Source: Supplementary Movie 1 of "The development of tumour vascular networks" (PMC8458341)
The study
The authors film human endothelial cells, breast cancer cells (MDA-MB-231) and pancreatic cancer cells (BxPC-3) in an in vitro vascular assay, and use custom image analysis to extract vertices and edges and compare how any networks are organised over time.

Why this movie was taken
It is the endothelial (angiogenesis) case. Endothelial colony-forming cells isolated from healthy human peripheral blood were seeded, 15,000 per well, onto 10 µl of Matrigel in an angiogenesis µ-slide. No drug treatment or fluorescent label is mentioned for this assay; the frames are greyscale, and cells appear dark on a lighter background. A single panel shows one round well at 10× magnification. The straight grid lines are probably seams between stitched image tiles (not stated in the paper). The clock at lower left runs from 0 to 1 day 23 h 30 min; 96 frames, about 30 min apart. Scale bar 1000 µm.

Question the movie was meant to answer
How does the arrangement of endothelial cells on Matrigel change over about 48 h, and what happens to any connections between them?

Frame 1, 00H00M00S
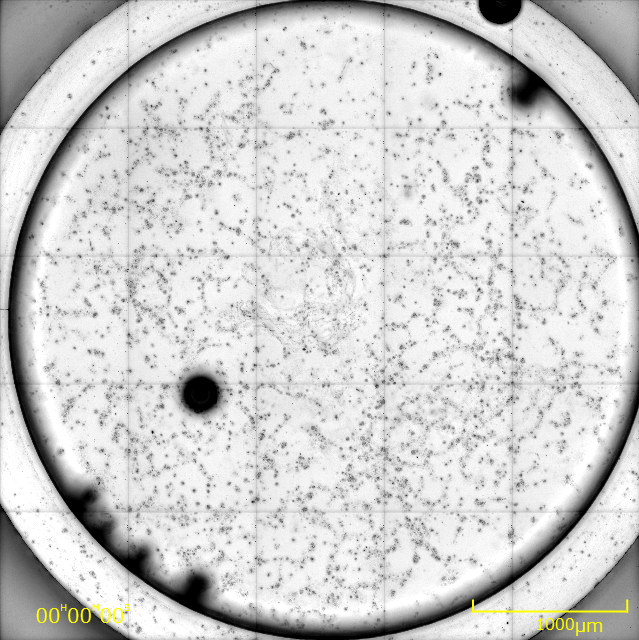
Endothelial colony-forming cells, blood-derived progenitors committed to the endothelial lineage, have been seeded on Matrigel, a soft basement-membrane gel rich in laminin and collagen IV. In other work on this assay, these cells bind the matrix through integrins, spread, pull on the gel with actomyosin and migrate toward one another, probably guided by matrix tension and by secreted cues such as VEGF. Where they meet, VE-cadherin junctions can join them into cords that enclose cell-free meshes. This relies mainly on rearranging existing cells rather than on proliferation, so it models the assembly and remodelling of a vascular plexus without blood flow or supporting mural cells. The experiment asks whether such connections form here, how they are organised, and how long they last over two days.

At time zero the cells have settled but not organised. Most are compact and rounded, single or in small clumps and short rows, with no clear long protrusions or continuous cords, as expected before much spreading. Their density is uneven, higher in the lower right part of the well, probably from seeding; chance neighbours there may connect first. The short rows are probably cells that landed close together, so they are not yet evidence of junctions.

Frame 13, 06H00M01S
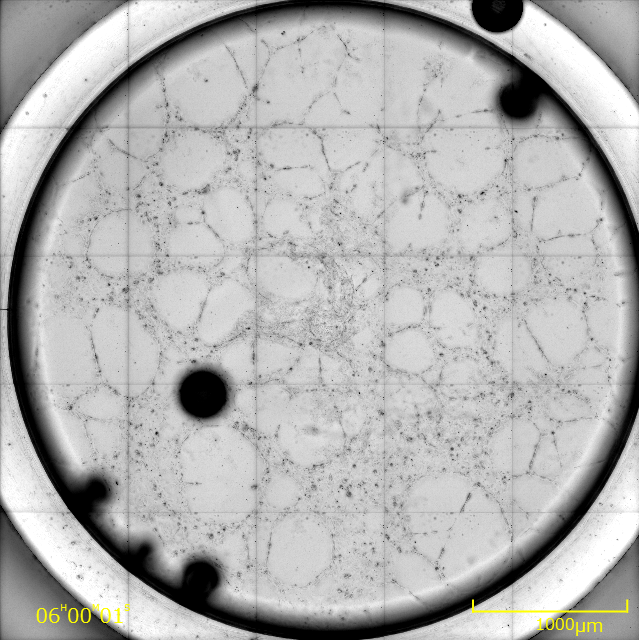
The endothelial cells have organised themselves from scattered single cells into a plexus of cords and multicellular bands around cell-free meshes. Pattern appears quickly: within the first hour cells flatten, line up and clear small spaces, and by 2–3 h many meshes are outlined. Other endothelial cells on Matrigel keep a similar timetable, with first contacts within an hour and connected networks by six [PMC12074657]. Such speed favours spreading, migration and traction on the gel over proliferation.

After that, remodelling is slower. Meshes widen and become rounder with smoother borders, as expected if contractile cells along the rim pull against one another. New links are still being made: near the left wall a short free row of cells at 1 h joins the rim below by about 2 h and lengthens into a straight, thin cord. Others fail. Below the large bubble, one strand shifts sideways as the small space behind it closes and merges into the neighbouring band; the strand crossing from it parts by about 3 h, and its two ends draw back toward opposite rims, leaving a short spur on one side. Weak adhesion or too few cells under tension could explain the break.

The earlier guess that dense areas would connect first is not supported: distinct cords are clearest where cells are sparse, while the crowded lower right remains a broad, poorly resolved band. Lumens cannot be judged here.

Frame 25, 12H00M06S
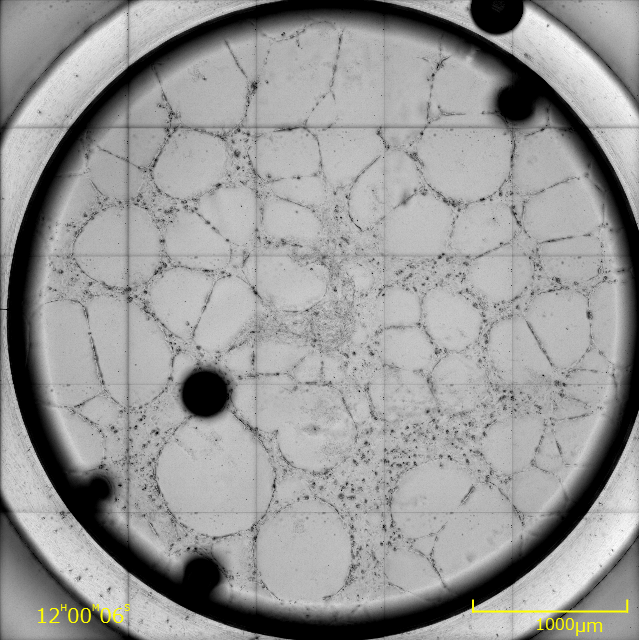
The plexus is now maturing more than being built. Most meshes seen at 6 h can still be recognised, but their loose, dotted borders have condensed into thin, nearly continuous cords. Endothelial cells are probably shortening the rim by actomyosin pulling and strengthening cell-cell contacts, though junctions are unlabelled. The mesh below the large bubble widens steadily from about 0.5 to 0.75 mm, and the spur left by its broken strand shortens into the advancing rim by about 9 h, so failed strands can be reincorporated rather than lost.

Pruning continues: a cord crossing the large lower-right mesh parts near its middle at about 8 h, leaving facing stubs, the upper one still tethered to its rim by a fine thread. Loose spurs elsewhere disappear. The cord near the left wall gains its upper anchorage at about 7 h and persists, but by 12 h it has drawn out to a faint neck in its upper part, probably a weak point with few cells.

As meshes expand, the broad bands between them narrow and the central sheet contracts. Dark, compact cells stand out more in the crowded lower bands; they could be clusters, cells unable to spread, or dying cells, and contrast alone cannot tell which.

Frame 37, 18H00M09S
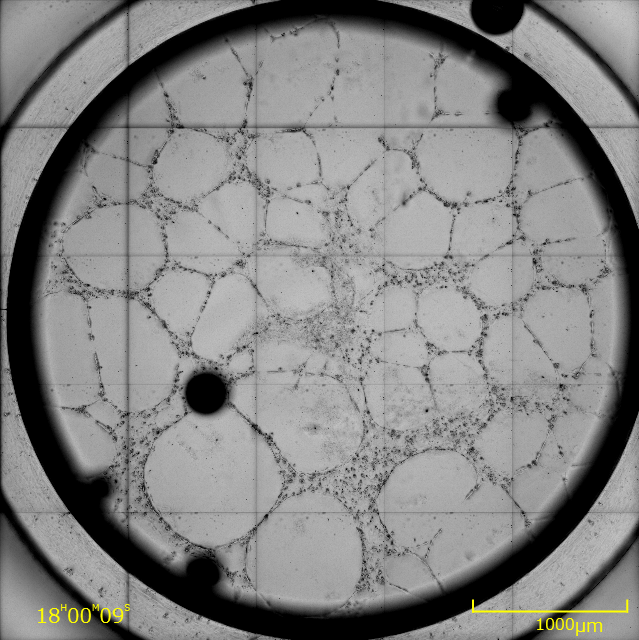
The endothelial plexus is coarsening: cells gather into fewer, denser strands while weaker links fail. The mesh below the large bubble widens gradually from about 0.75 to 0.9 mm, and the bands around it narrow and become more crowded. Tension along the rims and cells sliding into the bands could both produce this without new cells. The crowded lower right finally begins to resolve, with a clearer mesh opening above a compact band.

Losses now concentrate in thin cords, many toward the well edge. The long cord near the left wall, which earlier seemed secure, opens at its thin neck by about 15 h and becomes a broken row of segments, so anchorage at both ends did not protect it. Another cord near the right wall loses its outer connection, and the small triangle of cords at lower right largely disappears. The upper stub in the lower-right mesh hardly moves and keeps its fine tether to the rim, so it is neither absorbed nor set free.

Many cords look more beaded, with compact cells standing out. Cells may be rounding as adhesion or survival weakens, or clustering under tension; without a viability marker these cannot be separated.

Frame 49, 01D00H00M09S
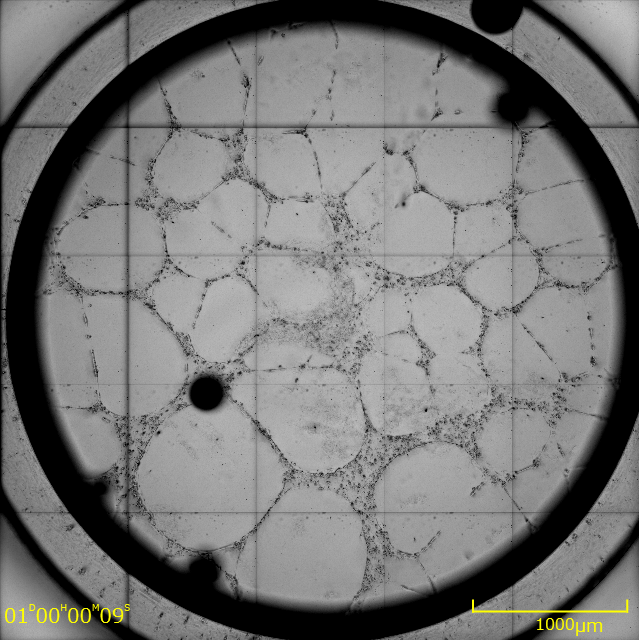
The plexus keeps coarsening, and losses now reach well inside it, so cord failure isn't confined to the well edge. The clearest case is right of centre, where several small meshes share cords: the right-hand link parts by about 20 h, the lower one by 22–23 h, and the upper one thins to a hair. Cells gather into a forked cluster that is still tied to the central sheet by two thin cords. A strand crossing the upper-left meshes also detaches at its ends, and a diagonal cord at upper right breaks. Tension probably exceeds adhesion where only a few cells carry a link.

Small meshes are also lost by closing. At upper middle, two nearly parallel cords come together between 18 and 24 h and run as one, erasing the narrow mesh between them. Near the left wall, the outer corner of a little loop is drawn onto the neighbouring junction while its lower strand comes off and shortens against the broad band. In other endothelial cells on Matrigel, merging and closure likewise drive this phase [PMC12074657].

The mesh below the large bubble creeps from about 0.9 to 0.95 mm with a continuous rim. Multicellular bands survive, probably because many cells share the load, and the central sheet condenses into a curved band. The broken left-wall cord barely changes, and one near the right wall fragments similarly. Stranded segments can therefore persist for hours, though their viability is unknown.

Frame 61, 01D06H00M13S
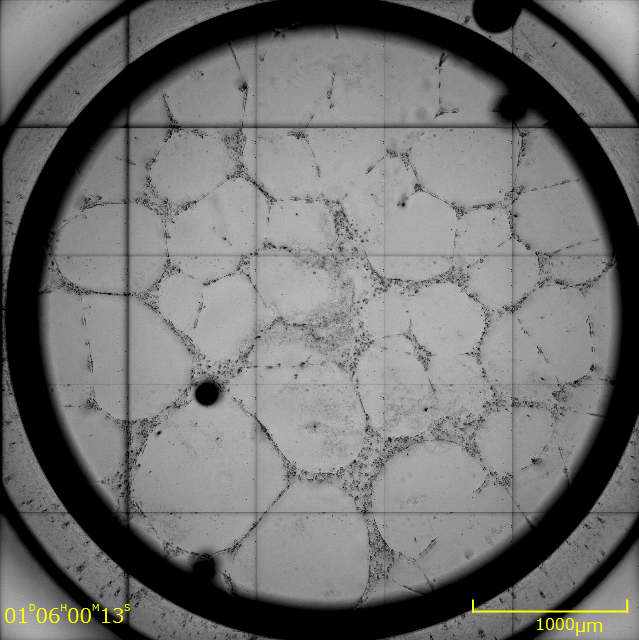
The endothelial plexus is now losing more links than it gains, but its cells still try to reconnect. At the upper middle, the cord crossing between meshes separates from its lower junction while the link above thins away, opening those meshes to each other. The diagonal spur nearby parts in mid-length at about 25 h: the inner half shortens to a stub, while the outer, spindle-shaped half sends a fine process to the node beyond it and joins it by about 28 h. Near the right wall, a band lengthens and regains contact through a fine thread with the clump it lost at about 23 h. The cells remain motile and adhesive, so link loss is not simply uniform death.

Not every attempt holds. From 26.5 h the forked cluster and the rim to its right send fine processes toward each other across the gap opened at about 20 h, but no lasting bridge forms. The cluster's left-hand links also thin and are parting by 30 h, yet it stays in place, probably held by matrix adhesion.

Elsewhere losses continue. The loose upper-left strand dwindles to a few dots, a lower-right mesh rim breaks and leaves an isolated clump, and the right-hand diagonal cord becomes segments. Broad bands thin too: the lower-left band narrows as the large mesh nears 1 mm, and the left arm of the central sheet condenses into a cord. Traction could pack these cells, but cell loss could contribute. The large mesh's rim is now doubtful beside the bubble.

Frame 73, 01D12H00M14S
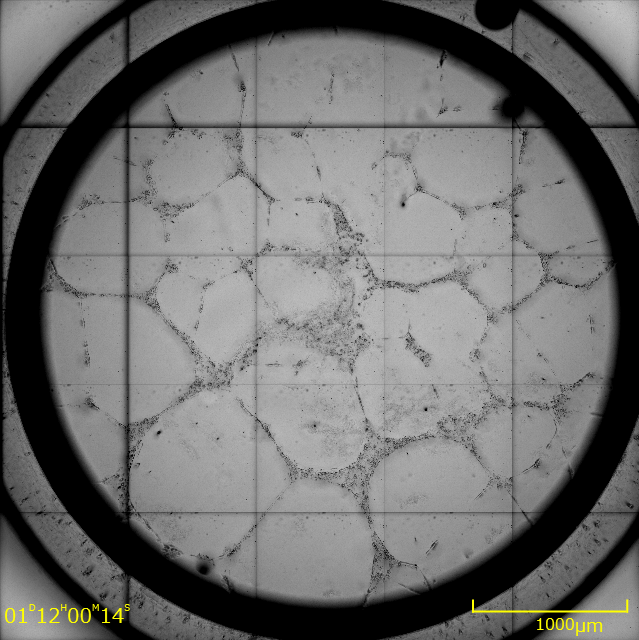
The endothelial plexus is shifting from simple coarsening toward disconnection. Thin bridges keep failing while cells in the surviving bands pack more tightly. At left, the cord joining two stacked meshes breaks near its middle at about 33–34 h, leaving a stub above, and the strand into the central band shrinks to a short remnant. The curved cord near the right wall loses its lower part. The diagonal cord below the large mesh thins and pales, so its cells may be detaching or moving toward its ends.

The bubble shrinks and disappears by about 1 day 9 h, exposing a compact multicellular node. The large mesh's rim is continuous on its left but open between the node and the right-hand cord, supporting the earlier doubt.

The forked cluster withdraws its fine processes toward the right-hand rim and its last left-hand links part, so by about 33 h it is a true island, short and dense, probably because its cells contract once no neighbour pulls on them. The rim facing it on the right pinches into a compact clump joined by thin strands. Traction explains this packing, but thinning without obvious gain nearby also leaves cell loss possible.

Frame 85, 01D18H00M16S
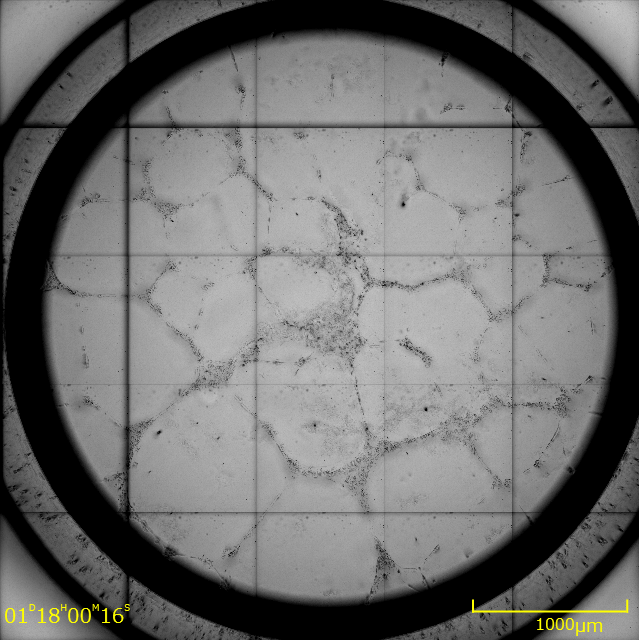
The endothelial plexus is now breaking up largely in place: links fail while most nodes barely move, so thinning and detachment appear to outweigh further coarsening. The most consequential loss is at the lower centre, where the vertical cord between two multicellular nodes narrows and parts between about 38 and 40 h, leaving a tapered stub above and a separate triangular cluster below. Large nodes therefore do not protect the narrow bridge between them.

The three-way junction near the right wall shows the same thing twice. Its short link above fades to a stub by about 41 h, and the thicker cord running to it from the right-hand junction draws out in the middle and parts at about the same time, so the junction is cut off from the rest of the plexus. The upper-middle strand shrinks to a small remnant. At left, the band between the central node and the lower-left band is drawn into a long fine cord that still holds, and the large mesh's right-hand rim thins at its upper end. The pale lower-left diagonal still nearly spans its gap.

The central sheet, the cord running right from it and the forked island persist, probably through strong local adhesion. Little matching build-up appears nearby, making detachment or death more plausible than traction alone, although unlabelled cells cannot confirm it. Some nodes and cords also gain blurred edges while specks on the gel stay sharp, so part of the paling may be cells lifting out of focus.

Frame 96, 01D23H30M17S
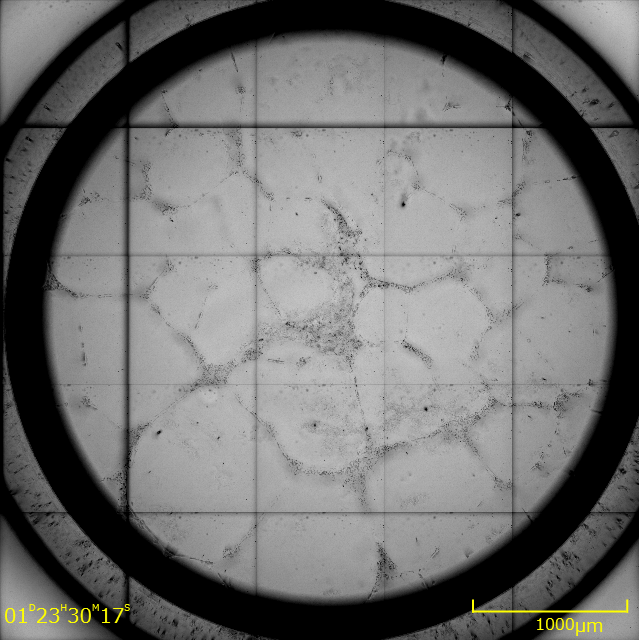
The endothelial plexus ends the recording still partly connected, continuing its slow breakup with no lasting new links. The triangular cluster at the bottom loses its fine side connection by about 1 day 21 h. The pale lower-left diagonal now breaks, leaving a lower stub and faint remnants above, and the cord from the right-hand junction toward the near-wall mesh stays a short fragment. The horizontal strand at upper middle breaks into isolated pieces.

The forked island becomes slimmer but stays within about 25 µm of its place, probably held by matrix adhesion. At about 44–45 h a fine process briefly bridges the gap between it and the central sheet, then opens again by 45.5 h, so some cells seem able to extend but not to keep a contact. Thinness alone does not determine failure: the fine vertical cord below the central sheet still spans its gap.

The central sheet and lower-right band persist, although the band narrows and pales. Cell loss is plausible, but blurred edges around several nodes suggest that cells rising out of focus contribute.

Over two days, the cells formed connections within hours, enlarged meshes by consolidation and rupture, then progressively disconnected. Endothelial networks on Matrigel are known to become unstable after about a day [PMC9600603]. Declining survival, depleted growth factors or weakening matrix could explain this limited stability, but none is measured here.

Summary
Endothelial colony-forming cells on Matrigel assemble a plexus by spreading, pulling on the gel and each other, and probably joining through VE-cadherin junctions; none of these molecules is labelled here. Scattered, mostly rounded cells at 0 h aligned within the first hour and outlined many meshes by 2–3 h, too fast for proliferation to be the main cause. By 12 h, loose borders had condensed into thin cords around rounded meshes, with broad multicellular bands between them. From 12 to 24 h the plexus coarsened: thin cords broke, neighbouring cords zipped together, small meshes merged or closed, and the large lower-left mesh widened from about 0.75 to 0.95 mm. Between 24 and 30 h losses led, but a few cells still made new contacts. After about 30 h losses clearly outweighed gains. Bands packed and narrowed, then links failed while most nodes stayed put. At 47.5 h a partly connected remnant survived around the central sheet and lower-right band. Traction explains the early consolidation; late thinning without matching build-up makes detachment or death plausible, with cells rising out of focus a likely contributor to the paling.

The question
Endothelial cells change from a scattered population into a connected plexus within hours, then into fewer, larger meshes, and finally into a partly disconnected remnant. The 0 and 12 h frames show assembly; 24 h shows mesh merging and stranded fragments; 36 and 47.5 h show broken bridges, including the lower-centre cord that is intact at 36 h and absent at the end. Connections are therefore transient, with thin ones generally failing before broad bands. Assembly within six hours followed by merging and closing of meshes matches other endothelial cells on Matrigel [PMC12074657], and such networks are known to become unstable after about a day [PMC9600603]. The movie answers the arrangement question clearly for this well, but the fate of connections only partly: it shows when they break, not why, and cannot show junctions, lumens or viability. Cell contrast falls steadily after about 18 h while specks on the gel stay sharp, and the breast cancer movie shows no such fading up to 42 h, so a general loss of focus or illumination is an unlikely cause. One well gives no measure of variability.

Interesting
First, the durable central sheet lies over a wrinkled patch already visible at 0 h. A fold or stiffness difference in the gel might anchor cells there, although some of the persistent texture may be gel rather than cells. Confidence is moderate for the overlap, low for cause. Test by patterning gel folds or stiffness and labelling nuclei.

Second, cells keep trying to relink after the plexus starts to fail. Between 24 and 30 h a detached spindle joined a new node and a stranded clump near the right wall was re-contacted, and at about 44–45 h the forked island, free since about 33 h, was briefly bridged to the central sheet. The later bridge lasted only about an hour, so adhesion or force may decline before motility does. An early broken strand was absorbed by 9 h, but it was still attached to its rim, so it is not a fair comparison with the island. Confidence is high for the contacts, low for cause. Test with membrane and VE-cadherin labelling plus traction-force microscopy.

Third, the fine vertical cord below the central sheet outlasted several thicker links. Low tension, strong junctions or deposited matrix could protect it. Persistence is fairly certain; mechanism is speculative. Test by laser-cutting cords to measure recoil, with VE-cadherin, laminin and viability staining.

